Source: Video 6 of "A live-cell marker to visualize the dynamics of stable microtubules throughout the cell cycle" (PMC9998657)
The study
The authors develop StableMARK, a truncated human Kinesin-1 with a rigor mutation (G234A, very slow unbinding from microtubules) fused to two copies of mNeonGreen. It is intended as a marker for stable microtubules in living cells, and they test how it behaves and whether it disturbs the cell.

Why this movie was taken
StableMARK occupies the same microtubule sites as active Kinesin-1, so it could interfere with organelle transport. A living U2OS cell expresses StableMARK and mCherry-Rab6a, a marker of secretory vesicles that kinesins carry from the Golgi to the plasma membrane. One panel, two merged colours, TIRF microscopy, close-up of a small region. The colour key is not stated; magenta (the long curved line) is probably StableMARK on a microtubule and cyan probably Rab6a, with overlap whitish. The two were imaged simultaneously at 10 frames per second; the printed clock is in seconds, from 0.0 to 9.6. No scale bar is visible in the frames shown.

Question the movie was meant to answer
How do Rab6a vesicles behave in relation to a microtubule decorated with StableMARK?

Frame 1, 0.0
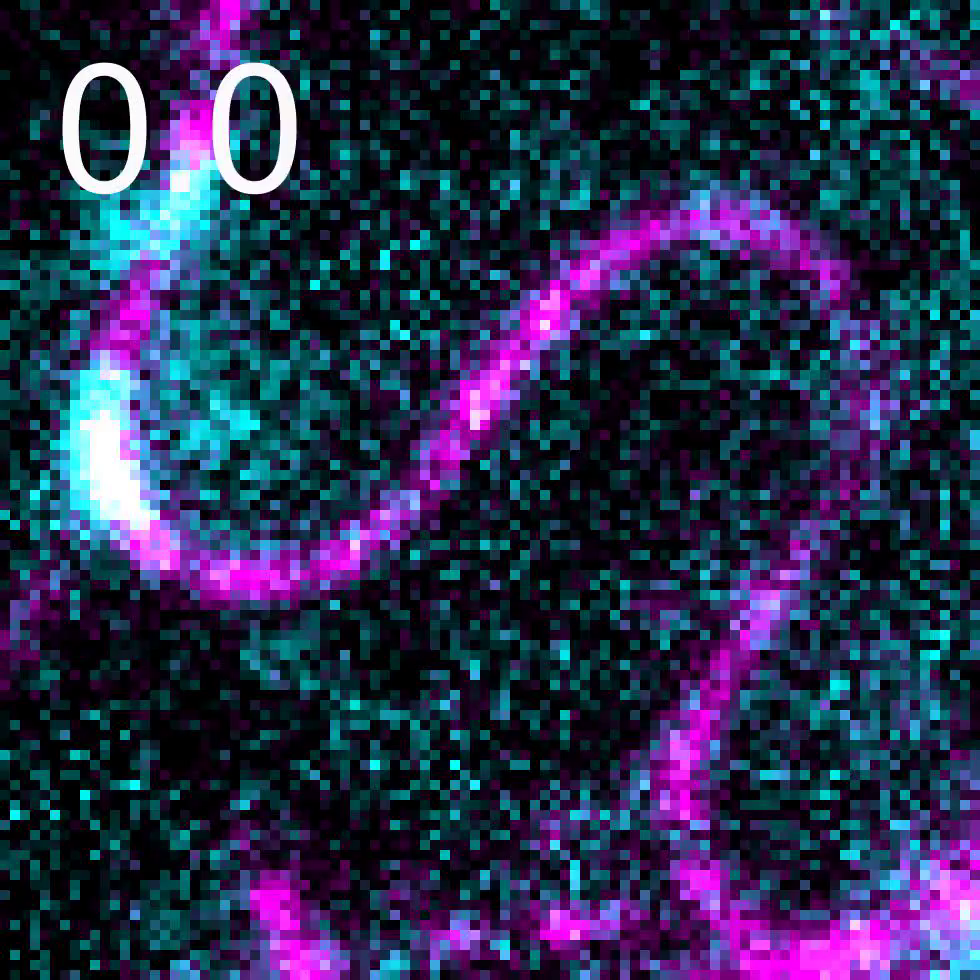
The system is a secretory transport route near the base of a U2OS cell. Rab6a marks carriers that bud from the Golgi, and in other work kinesins, including Kinesin-1, carry them along microtubules toward the plus ends, near the cell cortex where they fuse. StableMARK is a Kinesin-1 motor domain locked in its tightly bound state, so each molecule occupies a tubulin site that an active motor might need. The movie tests whether a carrier can still travel on a track decorated this way or whether it stalls or detaches.

At the start, StableMARK decorates a long, strongly bent filament, probably one stable microtubule, though a thin bundle cannot be excluded. Its uneven signal could reflect patchy binding or stretches lying deeper in the TIRF field. A strong Rab6a signal, assuming the likely channel assignment, overlaps the filament at a tight bend and is stretched along its curve. It is probably a tubular carrier or several vesicles close together, as 100 ms of movement would add little blur. A weaker Rab6a structure overlaps the same filament farther along, beyond a gap. Rab6a cargo therefore lies on or very near the decorated track, but one frame cannot show attachment, movement or microtubule polarity.

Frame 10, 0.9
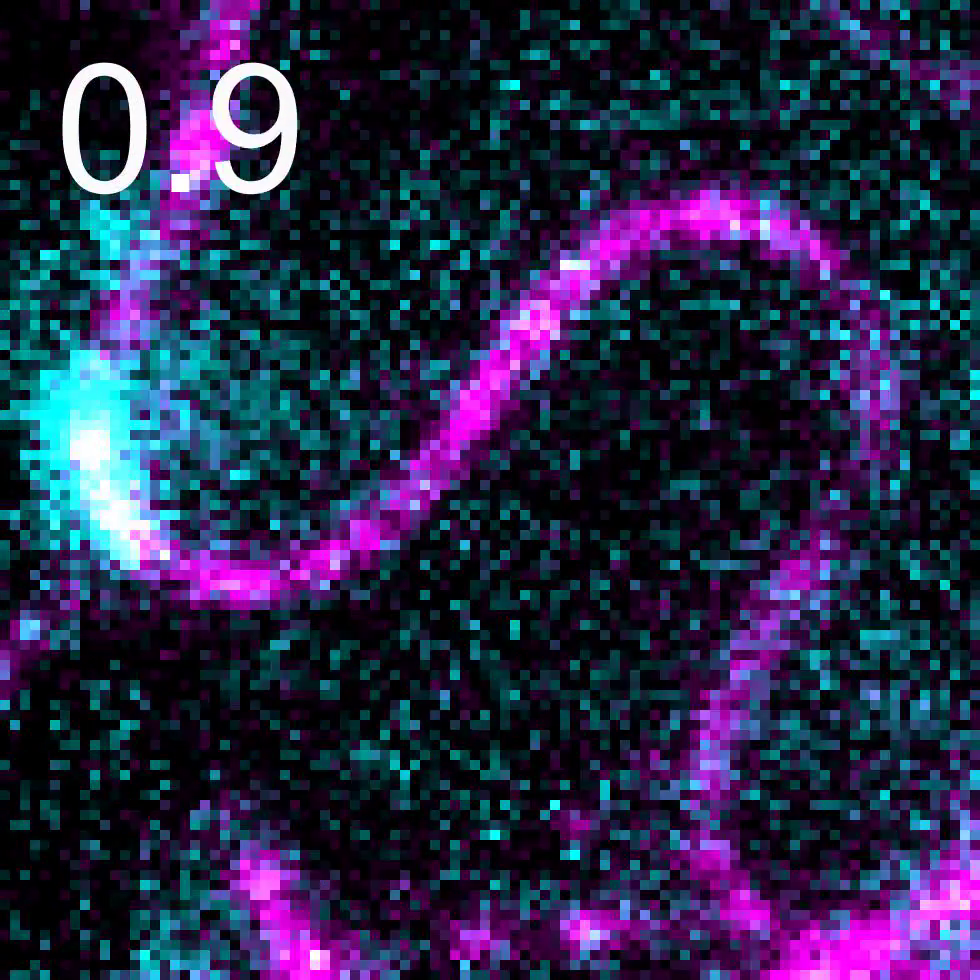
A Rab6a carrier is moving along the StableMARK-decorated filament. The weaker structure advances steadily along its straight stretch toward the bend, and by about 0.6 s its signal joins the rear of the stronger carrier. Progress in one direction along the filament's path, without obvious backward steps, favours motor-driven transport over diffusion. The filament itself barely shifts, so its sliding is unlikely to explain the motion. Bound rigor motors are therefore not blocking this carrier, probably because enough tubulin sites stay free or because several motors share the load. Kinesin is the expected motor, but without known polarity dynein remains possible.

The stronger carrier stays at the bend, its leading end creeping only slightly around the curve. It could be held up by the curvature, bound motors or a membrane contact. The two signals now overlap, which shows proximity rather than fusion. Retraction of a tubule into the larger carrier is another possibility. Faint Rab6a signal remains beside the filament, perhaps a separate vesicle.

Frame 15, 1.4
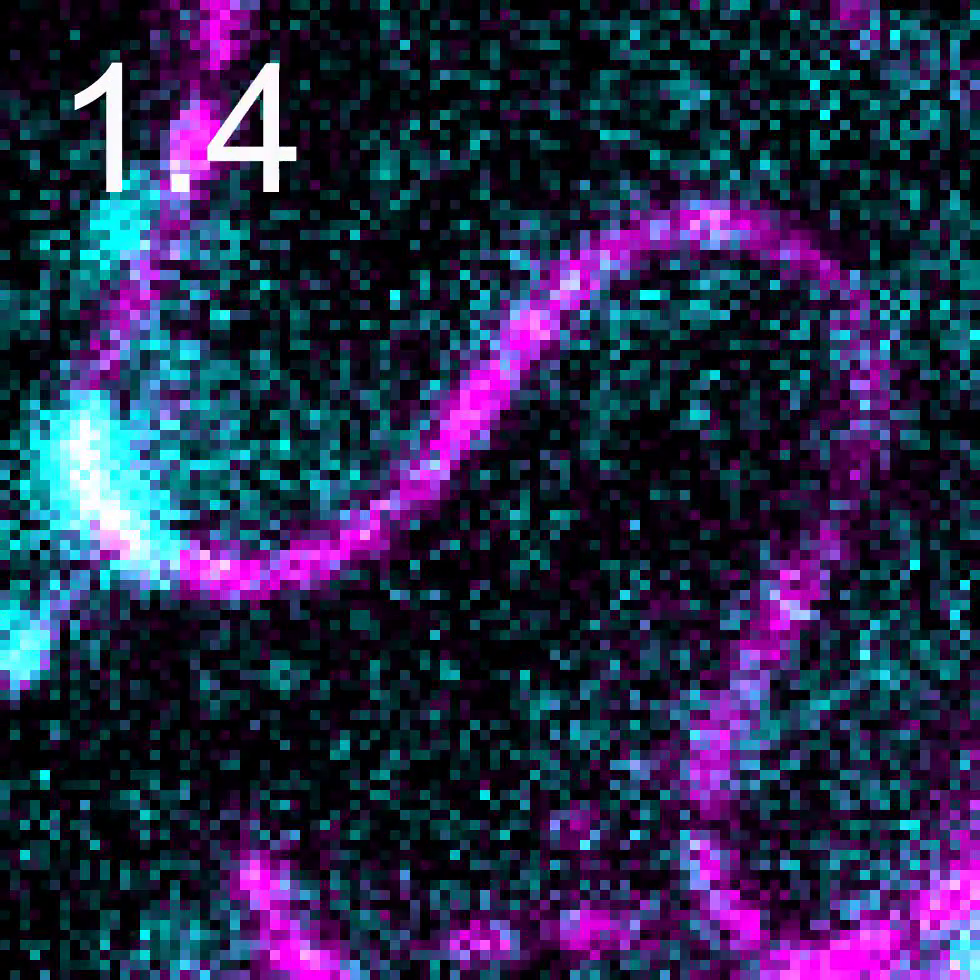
The large Rab6a carrier is creeping around the bend rather than being locked in place. Its rear edge draws along the StableMARK-decorated curve while its front gains only a little, so it shortens slightly as it advances. Motors could be pulling it slowly against a drag, or a stretched tubule could be retracting; bound rigor motors, curvature or a membrane contact could each supply the drag.

Another candidate is a crossing. A second, weakly decorated filament runs toward this same bend, and in other work cargo often pauses where microtubules intersect. From about 1.2 s a new Rab6a carrier comes into view on or beside that filament and by 1.4 s is clearly visible. It appears to be travelling toward the bend, though so short a track cannot yet show sustained transport.

The faint Rab6a structure beside the upper filament becomes more distinct but hardly moves, perhaps a vesicle settling deeper into the TIRF field near the membrane.

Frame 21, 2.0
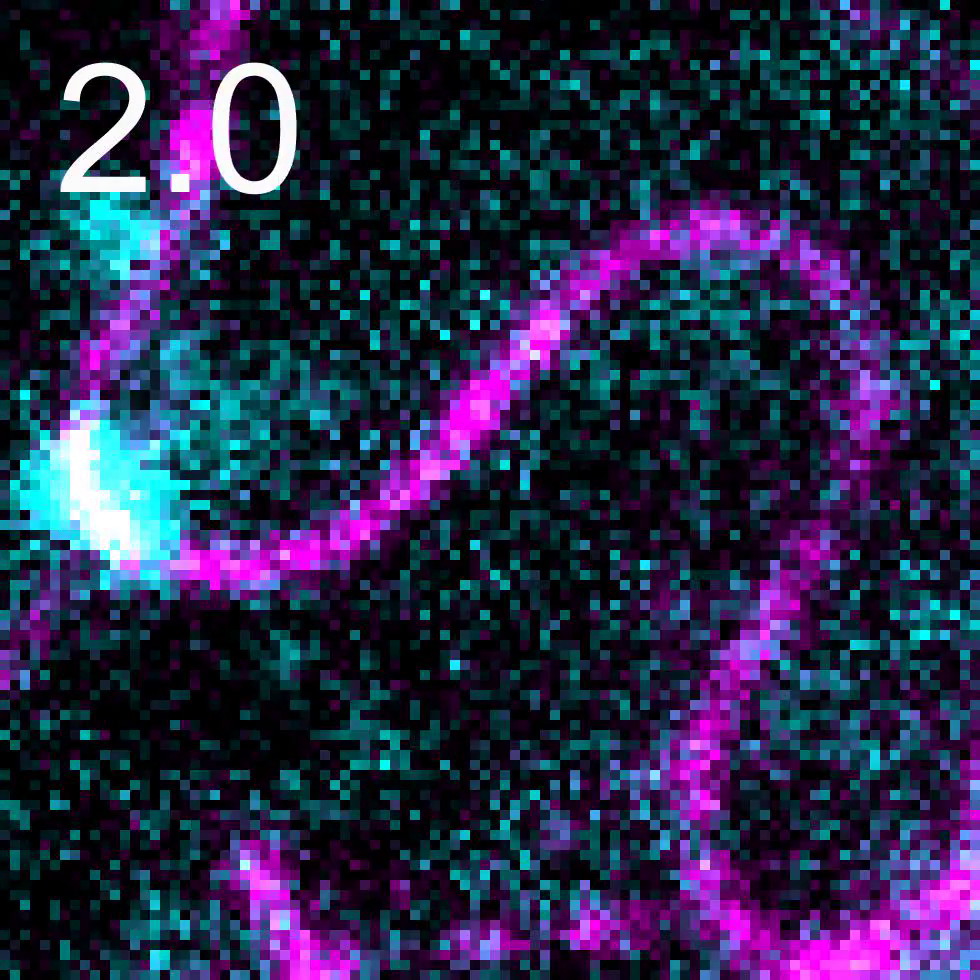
A second Rab6a carrier has now reached the crossing. It advances steadily along the weakly decorated filament, touches the large carrier by about 1.7 s and is no longer separate by 1.8 s, leaving the filament behind it with StableMARK but little Rab6a. This sustained, one-way approach supports motor-driven transport on a track that also carries rigor motors. The two carriers may be tethered, fused or simply too close to resolve.

The large carrier's earlier creep has stalled: its ends hardly advance, while by 2.0 s its signal is broader across the bend, probably because it includes the newcomer. Two carriers arriving by different filaments and stopping at the same place make a local obstacle, such as the crossing or a membrane contact, more likely than a general block by StableMARK, although dense local binding remains possible.

The vesicle beside the upper filament only flickers in place, so it is probably tethered or paused. The hazy Rab6a signal inside the bend shows no clear directed movement.

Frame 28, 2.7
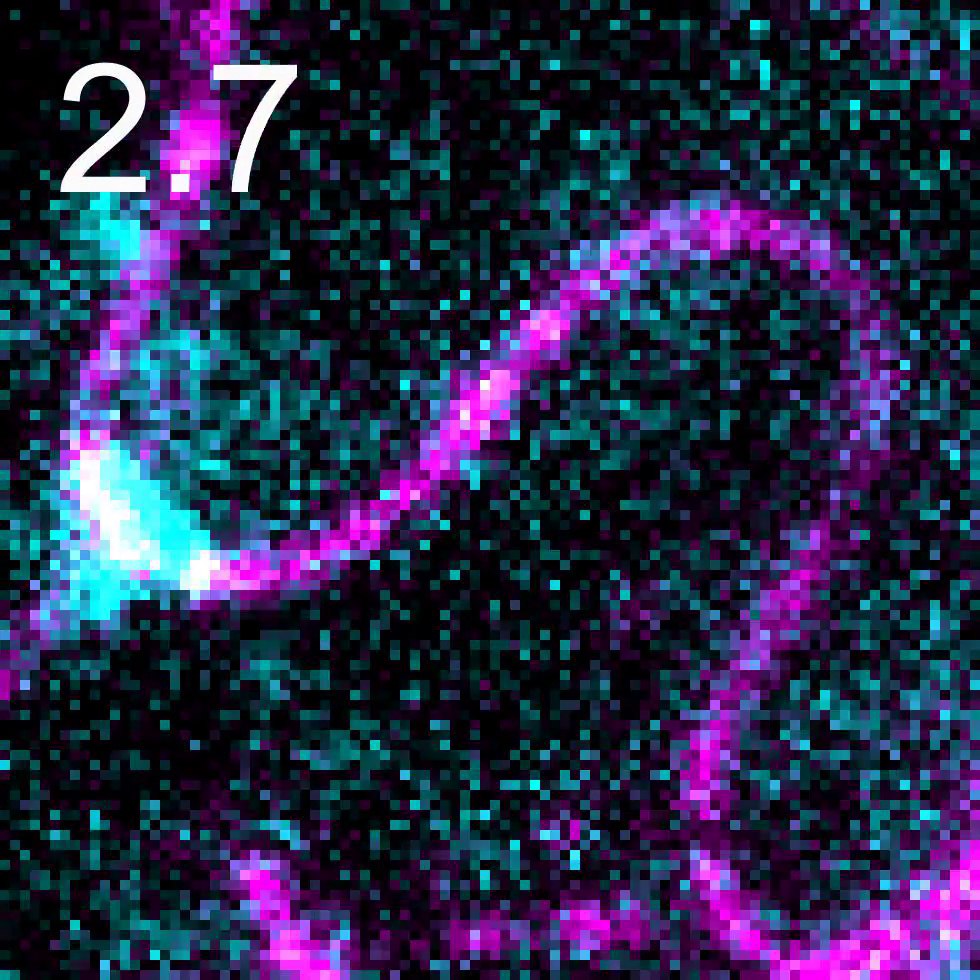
The large Rab6a carrier is creeping around the bend again, so the stall at 2.0 s was a pause rather than a lasting block. Its front inches along the StableMARK-decorated filament toward the long curve, while its rear draws down by a similar amount, mostly after 2.4 s. Both ends moving the same way suggests slow net transport, or a shift of membrane within the merged signal, rather than simple shortening. Motors probably still pull against drag at the crossing. The Rab6a signal also shrinks on the outer side of the bend and fills the inner side, as if cargo is being repositioned around the track.

From about 2.5 s, and clearly at 2.7 s, Rab6a signal reappears at the near end of the weakly decorated filament. This could be a third carrier arriving, the second one backing out, or a tubule drawn from the large carrier; its direction is not yet clear.

The vesicle beside the upper filament stays put, consistent with tethering.

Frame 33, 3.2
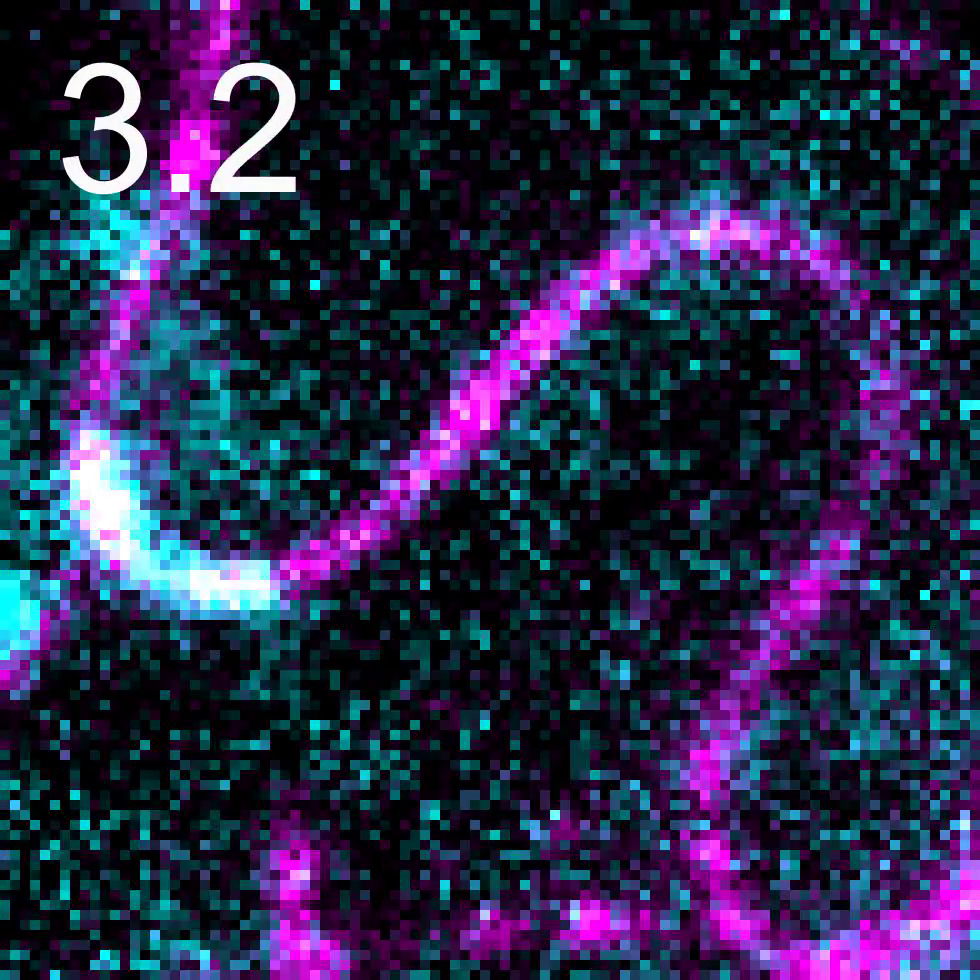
The Rab6a cargo gathered at the crossing is separating. A compact carrier pulls clear of the large one by about 2.8 s and runs outward, reaching the edge of the view by 3.2 s. This settles the signal that reappeared at 2.7 s: it was leaving, not a third arrival. It could be the second carrier reversing or a piece split from the large one. It does not retrace the incoming route. The second carrier came in centred on the weakly decorated filament, whereas this one crosses from one side of that filament to the other and lies clearly beside it by 3.1 to 3.2 s. It probably leaves on a different microtubule, unlabelled or too weakly decorated to see, or swings loosely around the filament. Its outward run therefore does not show that opposing motors share one track.

Meanwhile the large carrier stretches along the StableMARK-decorated filament. Its front advances steadily around the bend while its rear stays put, and its broad inner bulge thins into a curved tubule. Motors are probably pulling the front against an anchored rear, so the decorated lattice ahead still allows movement. Losing the other carrier may have eased the drag, though the timing alone cannot prove it.

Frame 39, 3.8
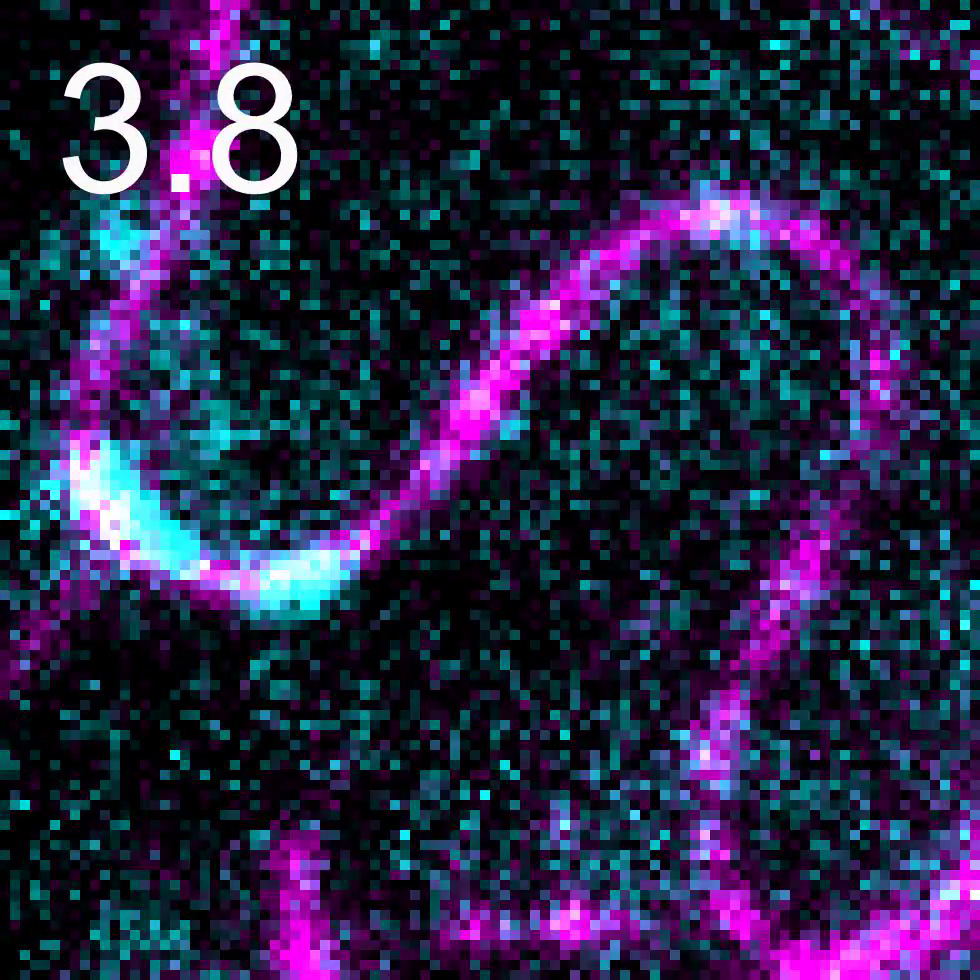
The Rab6a cargo at the bend is dividing into two masses, one held at the crossing and one leaving along the StableMARK-decorated filament. The front of the stretched carrier stops advancing until about 3.5 s while the middle thins. It then moves off around the bend, and by 3.7 to 3.8 s little Rab6a signal remains between the two, so the decorated filament shows through the gap. The rear mass keeps its end at the crossing and lies slightly toward the inner side of the bend.

Motors pulling the front against an anchored rear could have drawn out a tubule until it broke. Alternatively, two carriers that had merely been clustered, including the one that joined at 0.6 s, are parting, or a tether too thin to detect still links them. Either way, the front mass moves over decorated lattice while the rear stays put, which favours a local hold at the crossing over a general block by rigor motors.

The carrier that ran outward has left the view by about 3.4 s, and the vesicle beside the upper filament remains in place.

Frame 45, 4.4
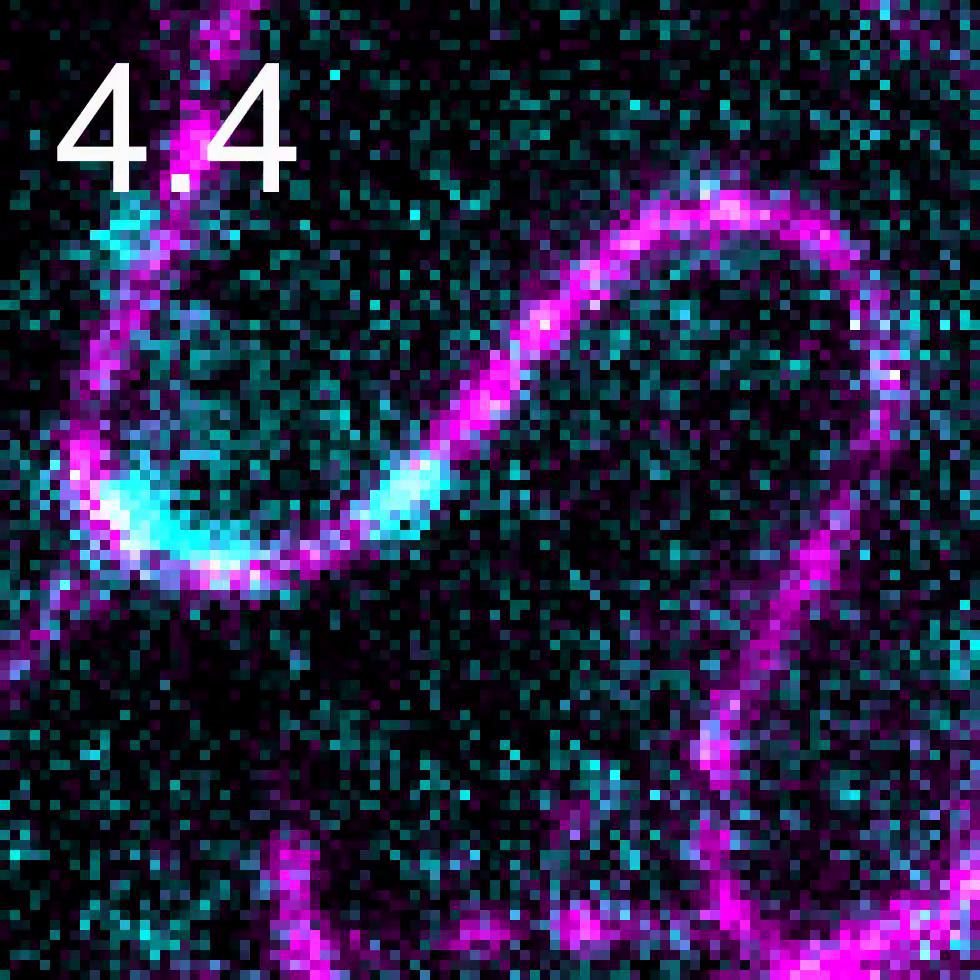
The front Rab6a carrier is now travelling on its own along the StableMARK-decorated filament. It leaves the bend and moves steadily onto the straighter stretch beyond, with no visible pause or reversal. It stays compact and close to the filament while the gap behind it falls to background, which supports a real parting of the two carriers over a stretched tubule, though a very thin tether could still escape detection. In vitro, single kinesin-1 motors fail at obstacles while teams of them get past (PMC6783262), so its steady run suggests either that enough tubulin sites are free between the rigor motors or that several motors share the load.

The rear carrier is no longer fully held. Its rear edge begins to draw away from the crossing, exposing decorated filament there, while its front reaches a little farther around the curve. This slow creep suggests a weakening local hold or motors pulling against drag. Most of its body lies on the inner side of the bend, off the decorated filament by more than half the filament's apparent width. It may be membrane pulled taut between attachment points, a carrier hanging to one side of its track, or cargo partly bound to an undecorated microtubule alongside.

The weakly decorated filament carries no new cargo above background, and the vesicle beside the upper filament stays put.

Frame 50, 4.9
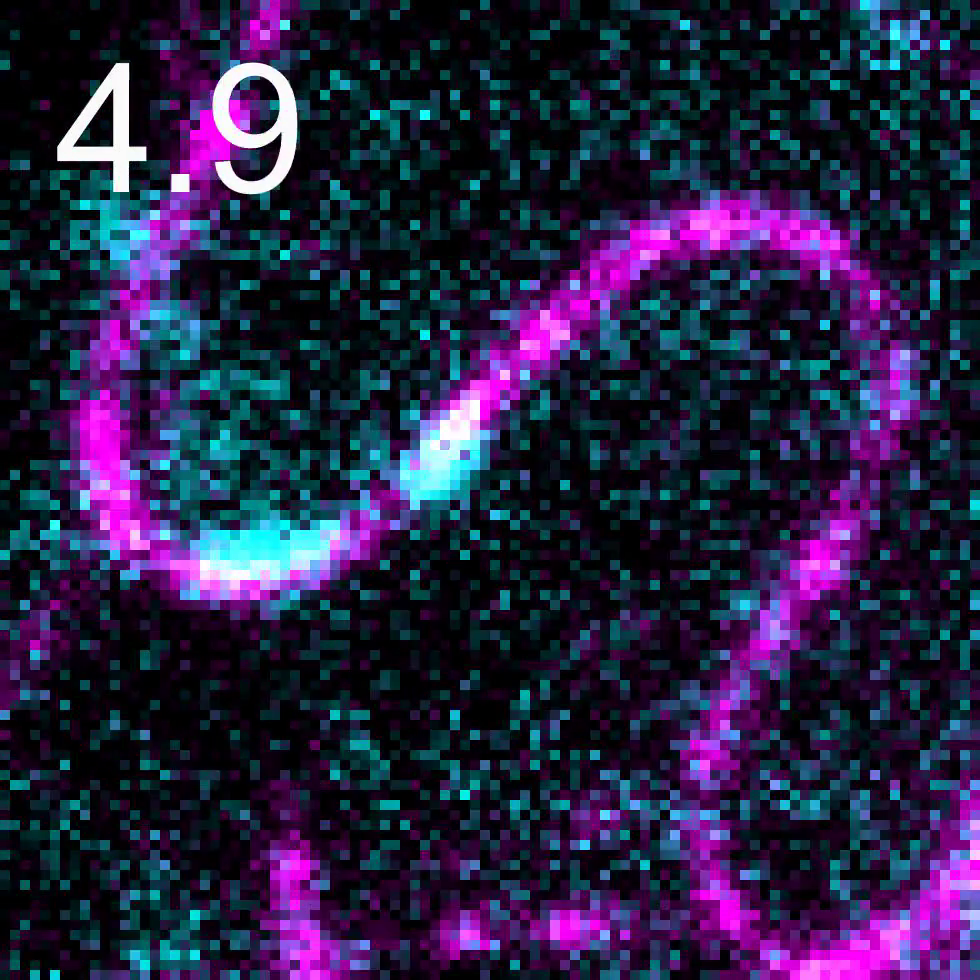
The rear Rab6a carrier has broken free of the crossing and now travels past the StableMARK-decorated bend, following the front carrier. Its rear edge starts to clear the tight part of the bend at about 4.7 s and is well past it by 4.9 s, while its front advances too, so the whole carrier is moving rather than stretching. This supports a local hold that has given way, perhaps a membrane contact or motors bound to the crossing filament.

The track responds at the same moment. The side of the bend nearest the crossing, which had bowed outward while cargo gathered there over the first two seconds, begins to swing inward from about 4.6 s, while the upper filament hardly moves. Such a recoil is what a microtubule under load would do when its cargo lets go, but other parts of the filament also wobble with no cargo on them, so the link is only probable. The filament left behind remains strongly decorated, so a passing carrier does not visibly strip the rigor motors.

The front carrier keeps advancing along the straighter stretch, but more slowly than the one behind, and the gap between them narrows. Two carriers moving the same way probably use the same class of motor; their different speeds could reflect motor number, drag or chance encounters with rigor motors. A thin tether remains possible. The vesicle beside the upper filament stays put.

